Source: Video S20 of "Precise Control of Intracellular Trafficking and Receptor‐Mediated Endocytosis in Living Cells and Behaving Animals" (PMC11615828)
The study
The authors build a tool that uses inducible dimerization to link chosen vesicles to the cytoskeleton in living cells. One partner, FKBP, is fused to a vesicle marker; the other, FRB, is fused to a microtubule-binding protein (EMTB). Adding rapamycin (100 nM) makes FKBP and FRB bind each other.

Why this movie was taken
It is part of the tests of how specific the tool is, using two vesicle markers in one cell of which only one carries FKBP. The cell is most likely a COS7 cell also expressing EMTB-CFP-FRB (not displayed). Top row, green: mNeon-FKBP-Rab5b, an early endosome marker. Bottom row, red: LAMP1-mCh, a lysosome marker without FKBP. Columns: whole cell with boxed region, enlargement of the box, and computer-tracked vesicle trajectories, which the paper elsewhere calls mean speed trajectories; no colour key is visible. The printed clock runs from 0 to 180 s, about 2.5 s per frame. Scale bars 10 µm (whole cell) and 5 µm (enlargement). The moment of rapamycin addition is not given in the available text.

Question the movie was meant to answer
When rapamycin links FKBP-Rab5b to microtubules, what happens, if anything, to the distribution and movement of Rab5b and LAMP1 vesicles?

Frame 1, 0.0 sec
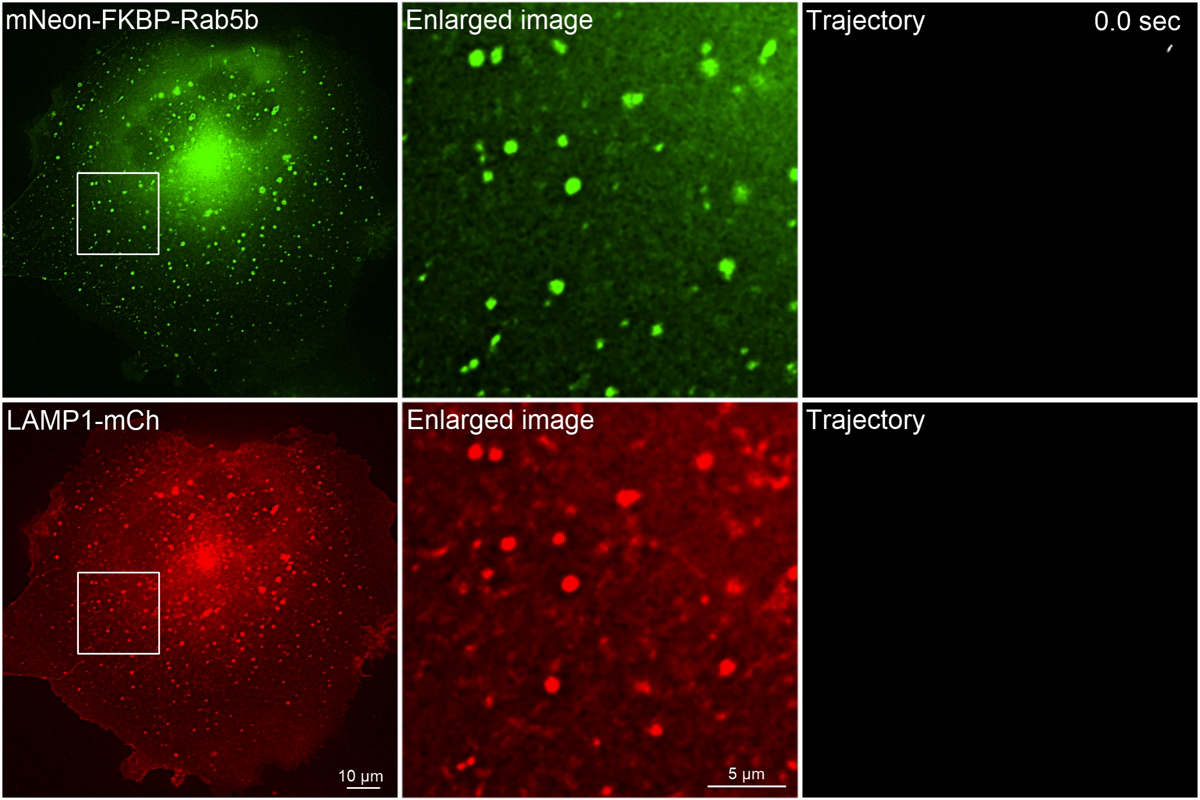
Early endosomes and lysosomes share this cell's microtubule network. Rab5, a small GTPase on early endosomes, recruits effectors for tethering and fusion, while LAMP1 is a membrane protein concentrated in late endosomes and lysosomes. From other work, kinesins generally carry such vesicles outward and dynein carries them toward the cell centre, with pauses and diffusive wandering between runs. Rapamycin should bridge FKBP-Rab5b to FRB on EMTB, which binds the microtubule lattice but is not a motor. It could therefore hold vesicles against the tracks and hinder transport; LAMP1 carries no FKBP and should be spared unless it shares a membrane with Rab5b.

That caveat matters here. Rab5b vesicles are scattered as separate, mostly round bodies throughout the cytoplasm, with a strong pool near the cell centre, and most of the larger ones in the enlargement have a LAMP1 counterpart at the same place. These are probably hybrid or maturing endosomes, perhaps favoured by Rab5b overexpression, although signal bleed-through cannot be excluded. LAMP1 also marks fainter, irregular or elongated structures without clear Rab5b, plus the cell edge, suggesting some protein at the plasma membrane. No Rab5b vesicles visibly line up along filaments. One frame cannot reveal motion, or whether rapamycin is already acting.

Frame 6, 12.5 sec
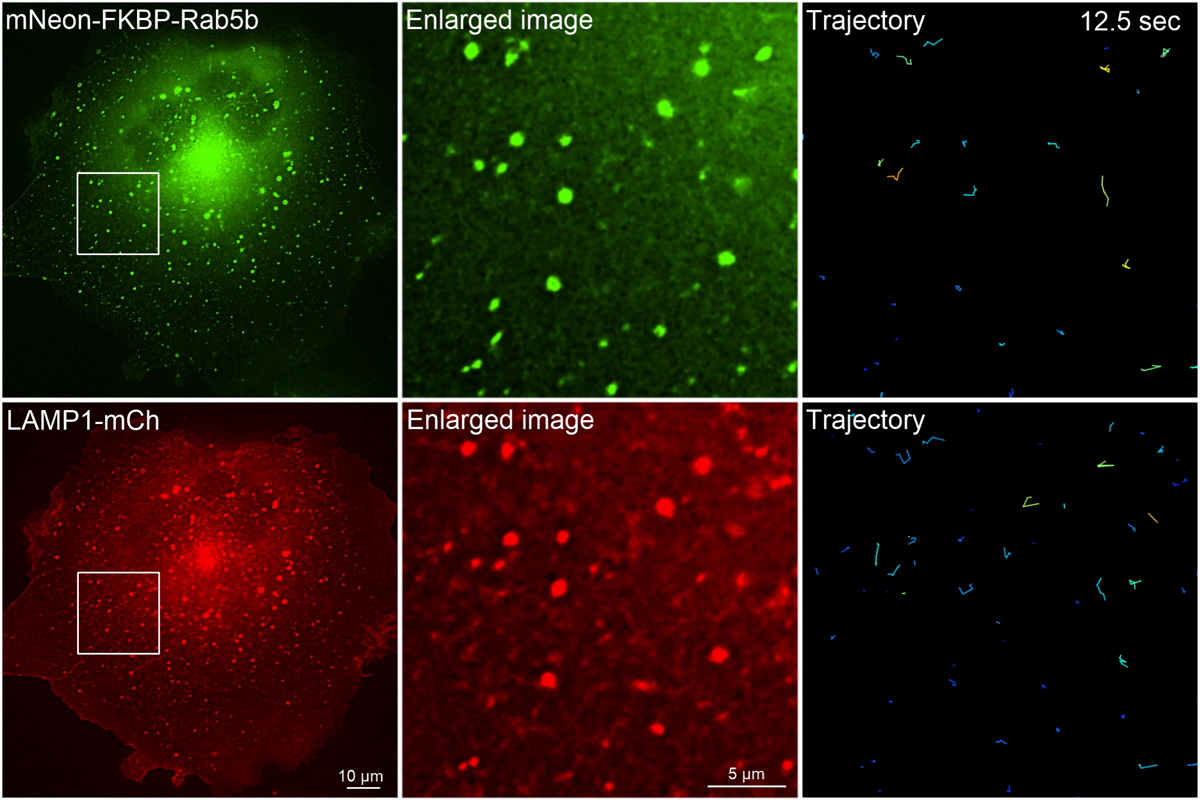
Transport is still active: most vesicles jiggle or drift within about a micrometre, as expected of pausing or crowded organelles, while one breaks into a fast run. A large vesicle positive for both Rab5b and LAMP1 lingers, then covers roughly 1.5 µm toward the cell-centre side between 7.5 and 10 s. That is about 0.6 µm/s, a speed typical of motors in other work, so dynein is the probable driver, though microtubule polarity is not visible. The Rab5b track display misses this run, so its short, kinked paths understate motion.

Both markers move together on this vesicle, and on a neighbouring pair that gradually separates, supporting shared membranes. Simple bleed-through looks less likely, because some bright Rab5b vesicles lack an equally bright LAMP1 signal.

Neither population has redistributed or aligned along filaments. If rapamycin is already present, coupling has not immobilised every Rab5b vesicle; this may equally be the state before it acts.

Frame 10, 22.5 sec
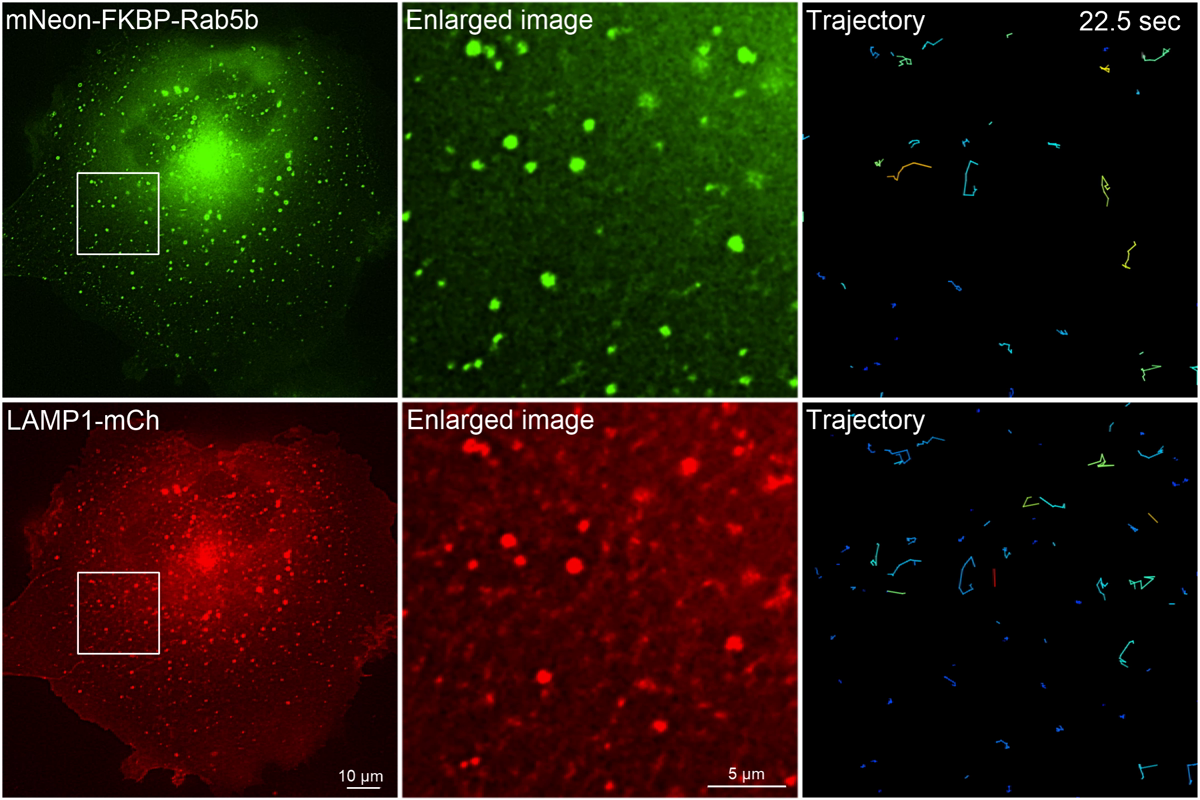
Motor-driven transport continues in short bursts between pauses, still with no sign that Rab5b vesicles are being locked to microtubules. One Rab5b/LAMP1 vesicle sits almost still until 17.5 s, then jumps about 1.6 µm within one frame interval and stops again. A neighbour runs about 1 µm in the last interval, and a larger vesicle advances about 2 µm, half of it in a single step by 15 s and the rest by 20 s. All three move broadly toward the cell centre, making dynein the likely driver, while many small peripheral vesicles barely move. The tracks follow the latter two runs but not the jump, so they still miss some of the fastest motion.

LAMP1 makes the same moves, so shared carriers should feel any tether on Rab5b even without FKBP on LAMP1. The double-positive pair that had been separating now closes again, from about 2.5 to 1 µm apart; this may be tethering or simply back-and-forth motion, and fusion is not visible. Another vesicle blurs in both channels, probably leaving focus. The overall distribution is unchanged.

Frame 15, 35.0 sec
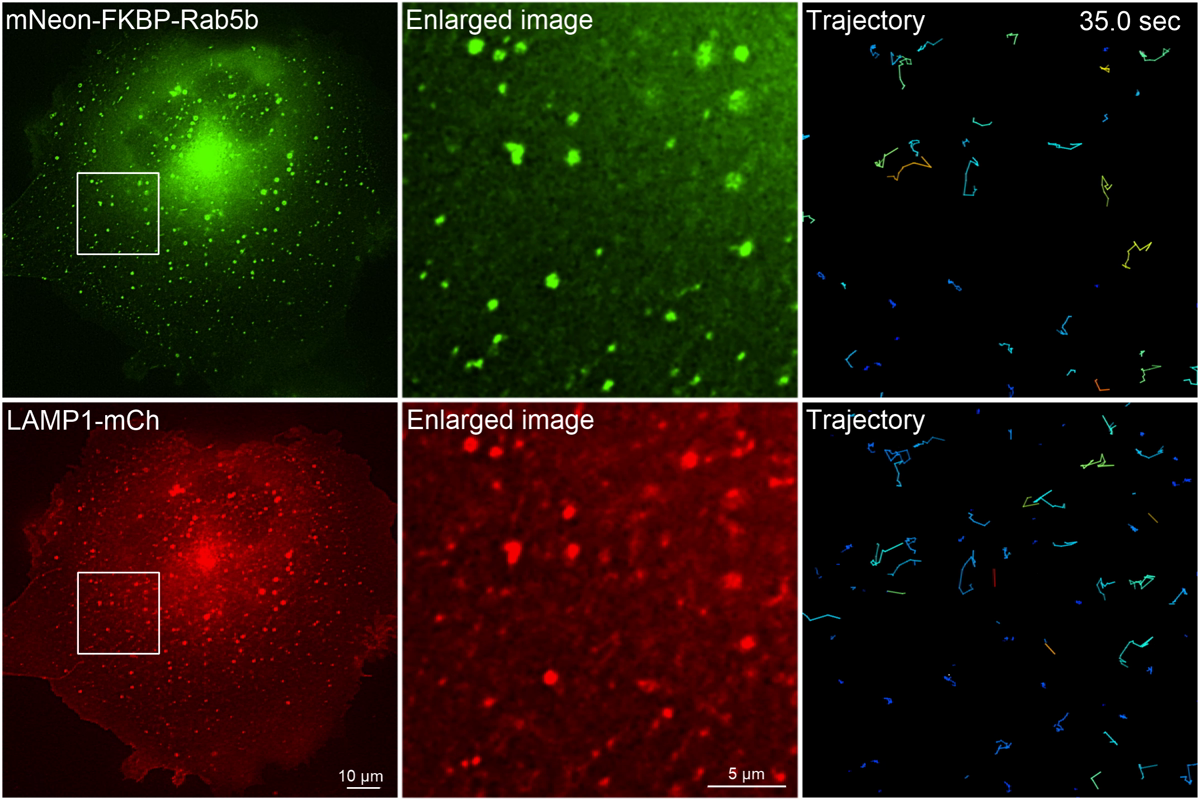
Three Rab5b/LAMP1 vesicles have now gathered into one cluster. They are not the pair that was closing earlier, which parts again to about 1.6 µm by 25 s. The first two are about 1.5-2 µm apart at 22.5 s, come within about 1 µm at 25 s and form an elongated body by 27.5 s; one of them is the neighbour that ran inward just before, and it turns back to make contact. A third, smaller vesicle joins between 30 and 32.5 s, and the lobes persist at 35 s. In other work, Rab5 recruits effectors such as EEA1 that cooperate in tethering and fusing early endosomes (PMC514490), so this is probably docking. Full fusion is not visible, and vesicles crowding at the same microtubule could look similar.

Elsewhere, vesicles mostly jiggle. A large double-positive one shifts about 1 µm and partly returns, as opposing motors or a loose tether might allow. A large LAMP1 vesicle nearer the cell centre wanders within about 0.8 µm; a softer Rab5b body stays with it through most of the interval, so it too is a shared carrier, and its slowness arises without any visible coupling. Neither population has redistributed or lined up along filaments, so rapamycin's action remains undetectable.

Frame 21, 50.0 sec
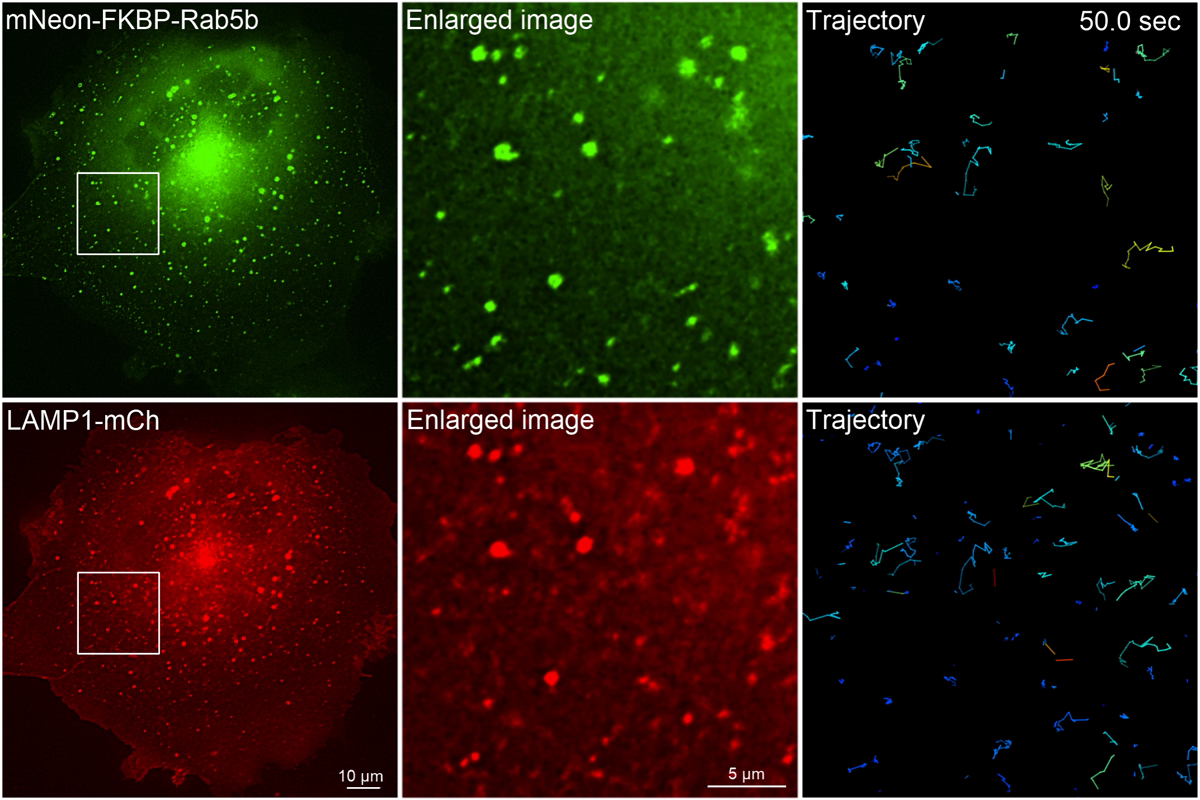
The three-vesicle cluster behaves as one unit, which strengthens the docking reading over chance crowding. It turns from an elongated body lying along one axis at 37.5-42.5 s to one lying roughly crosswise at 47.5-50 s, in both channels. Its lobes remain, so complete fusion is still not evident. Linked vesicles probably swivel as motors on separate members pull unequally.

Transport persists nearby: a double-positive vesicle beside the cluster shifts about 1.2 µm in steps, and a larger one zigzags another 1.5 µm toward the cell centre, whereas a third stays almost fixed throughout. Such mixed behaviour fits motors alternating with pauses or obstacles, and does not by itself indicate rapamycin coupling.

The large LAMP1 vesicle nearer the cell centre shuttles back and forth over 1-2 µm, and a Rab5b body goes with it, overlapping closely at 37.5 s and again at 47.5-50 s. Both markers probably ride the same carrier, so it offers no FKBP-free comparison. Neither population has visibly redistributed.

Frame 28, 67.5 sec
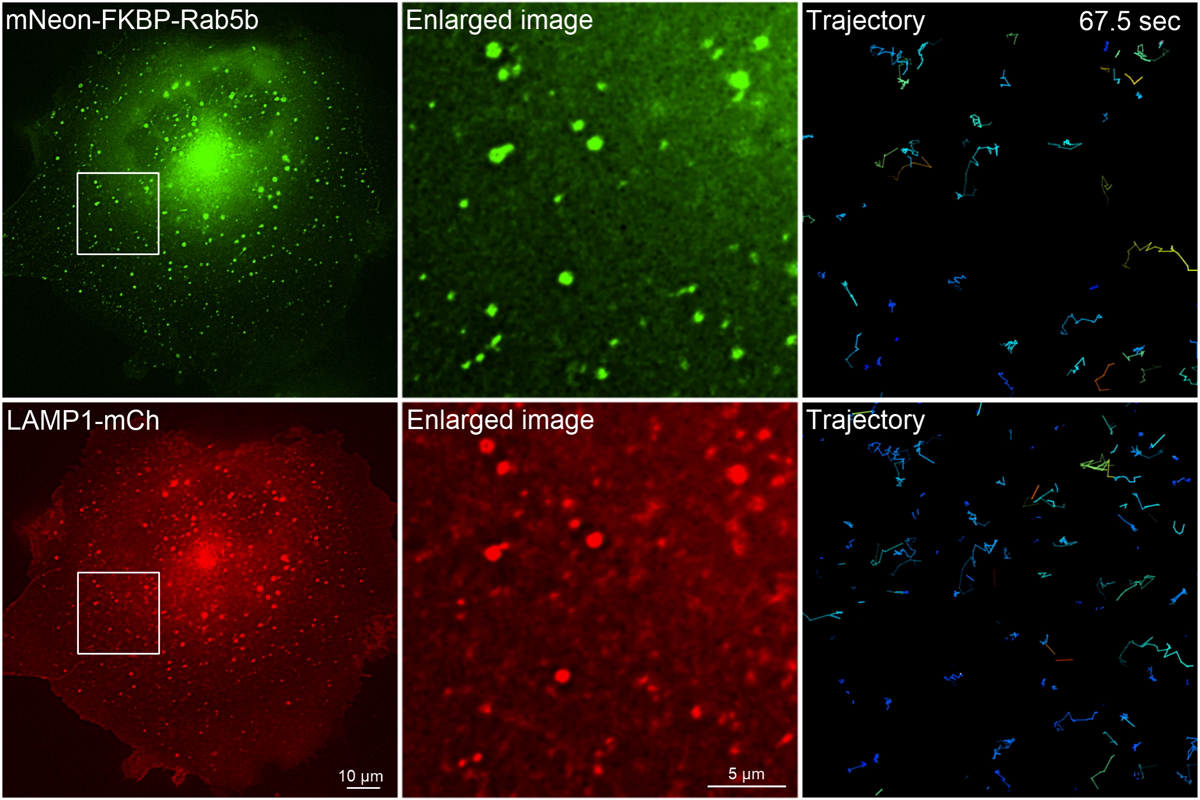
Long-range transport toward the cell centre is still working. The large vesicle that had been shuttling, positive for both LAMP1 and Rab5b, moves about 3.5 µm inward, covering most of that by 55 s and creeping afterward. Its opening speed of roughly 0.6 µm/s fits dynein, and the slowdown could reflect a pause, opposing motors or crowding beside the Rab5b-rich bodies it reaches. The LAMP1 track follows much of this run, whereas the Rab5b track catches only its end. The earlier zigzagging carrier also continues inward to the edge of the enlargement, in both track displays.

The docked cluster looks compact at 52.5 s, but by 65-67.5 s it is elongated again with distinct lobes. Its members have probably swivelled, partly out of the focal plane, rather than fused.

Small peripheral vesicles mostly jiggle in place. The overall distribution is unchanged, so any rapamycin coupling has not stopped transport on these double-positive carriers.

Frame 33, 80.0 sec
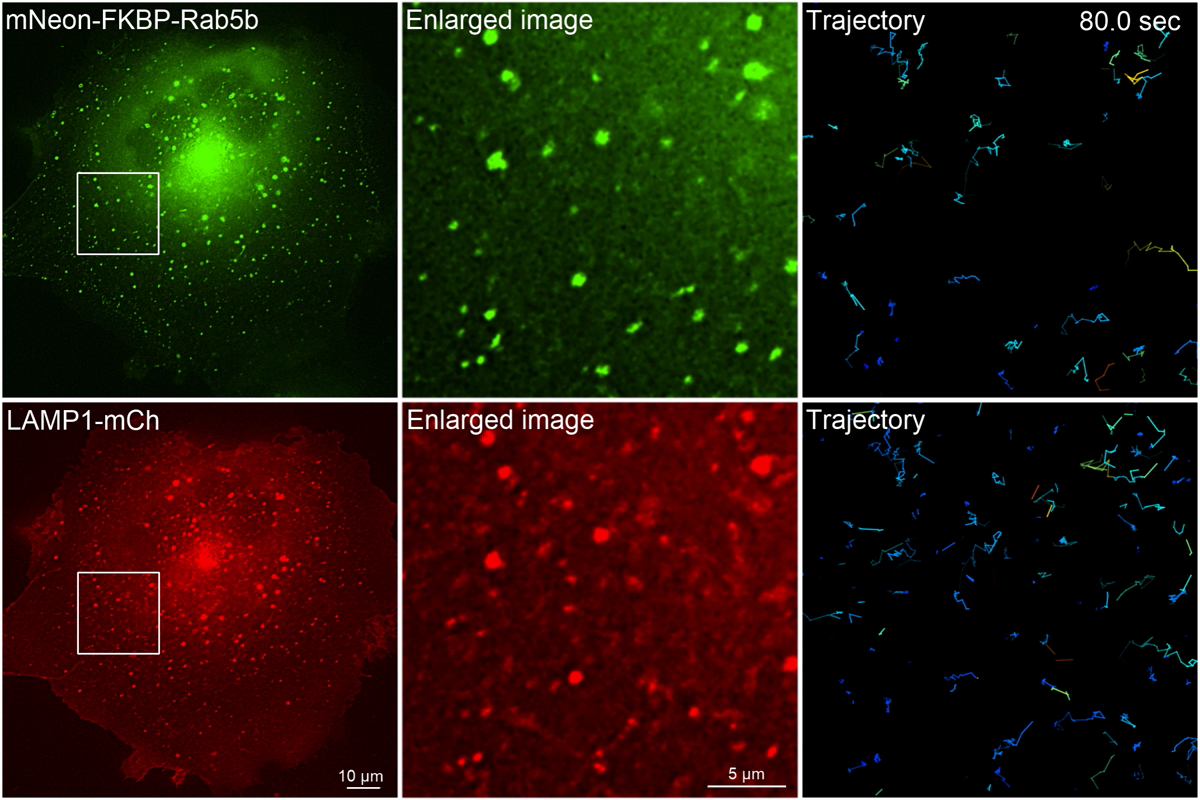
Small carriers are moving away from the cell centre as well as toward it. A small Rab5b vesicle stays within about 2 µm of a larger double-positive partner until 75 s, then runs outward, leaving the two roughly 3.5 µm apart by 80 s. Its direction and its speed, around 0.5 µm/s, make kinesin the likely driver. A small LAMP1 spot sits on it at 70-75 s and goes with it as a dimmer smear, so this is another shared carrier. Lower in the enlargement, another small Rab5b vesicle shifts about 1 µm inward in the last interval, along a faint LAMP1 streak that is probably a membrane tubule.

The docked cluster is contracting into a rounder body. Rab5b outlines a dim centre from 72.5 to 77.5 s while LAMP1 looks like one filled body. This could be an enlarged endosome after partial fusion, or vesicles packed in a ring; the bumpy outline at 80 s leaves fusion unproven.

An elongated Rab5b body with little LAMP1 hardly moves, as a tethered endosome might, but one stationary object cannot show coupling. Overall distribution is unchanged.

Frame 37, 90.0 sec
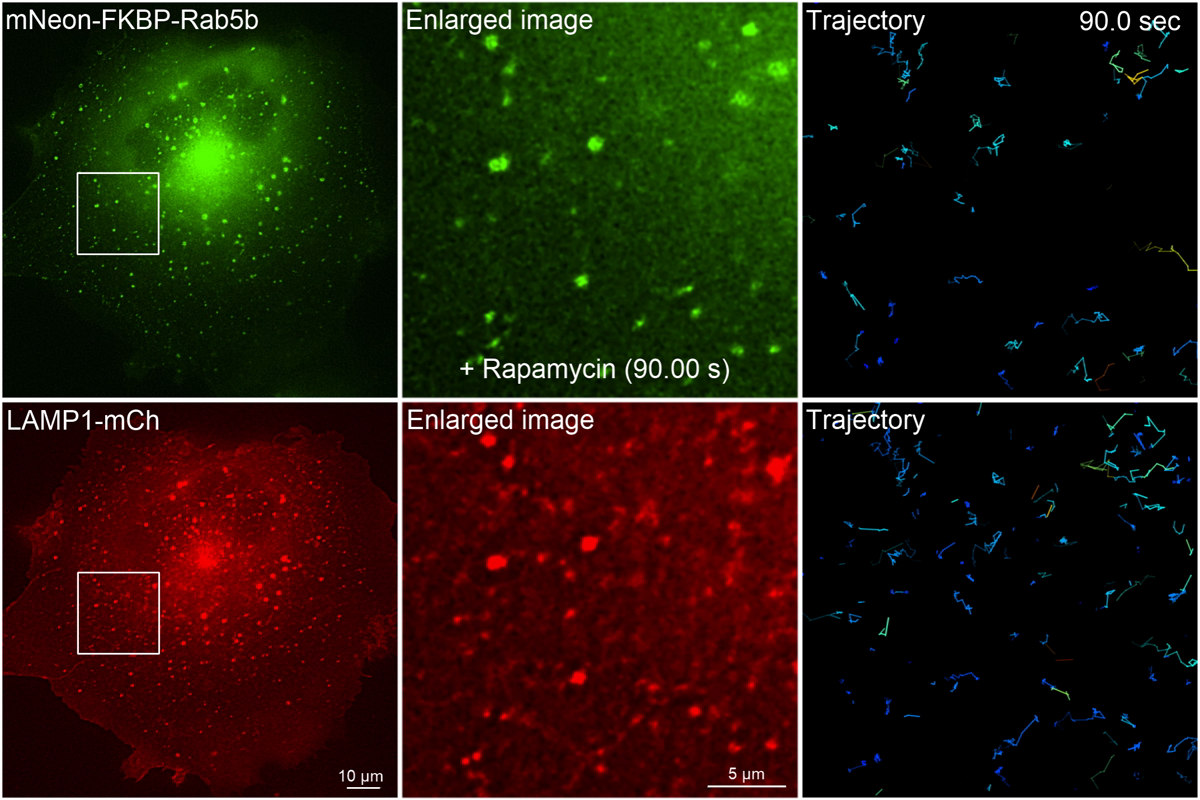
The cell now receives rapamycin: the caption marks addition at 90 s, so everything described so far was the untethered baseline, and earlier suggestions that coupling might already be acting can be dropped. The pauses, bursts, docking and near-stationary endosomes all arose without FKBP-FRB bridging, so slow motion or clustering alone cannot later count as tethering.

Baseline transport continues to the end. The zigzagging double-positive carrier leaves the inner edge of the enlargement by 85 s, consistent with dynein, and a small Rab5b vesicle appears to pass a larger one inward between 80 and 85 s, at about 0.6 µm/s. Most others jiggle. The docked cluster still changes between lobed and compact outlines.

At 90 s Rab5b endosomes lose about a quarter of their peak brightness and the larger ones look more ring-like, as expected for a protein on the limiting membrane. LAMP1 stays sharp in the same frame. A brief focus disturbance during the Rab5b exposure, as drug is added, is likelier than an effect of rapamycin, which must first enter the cell. Neither population has redistributed.

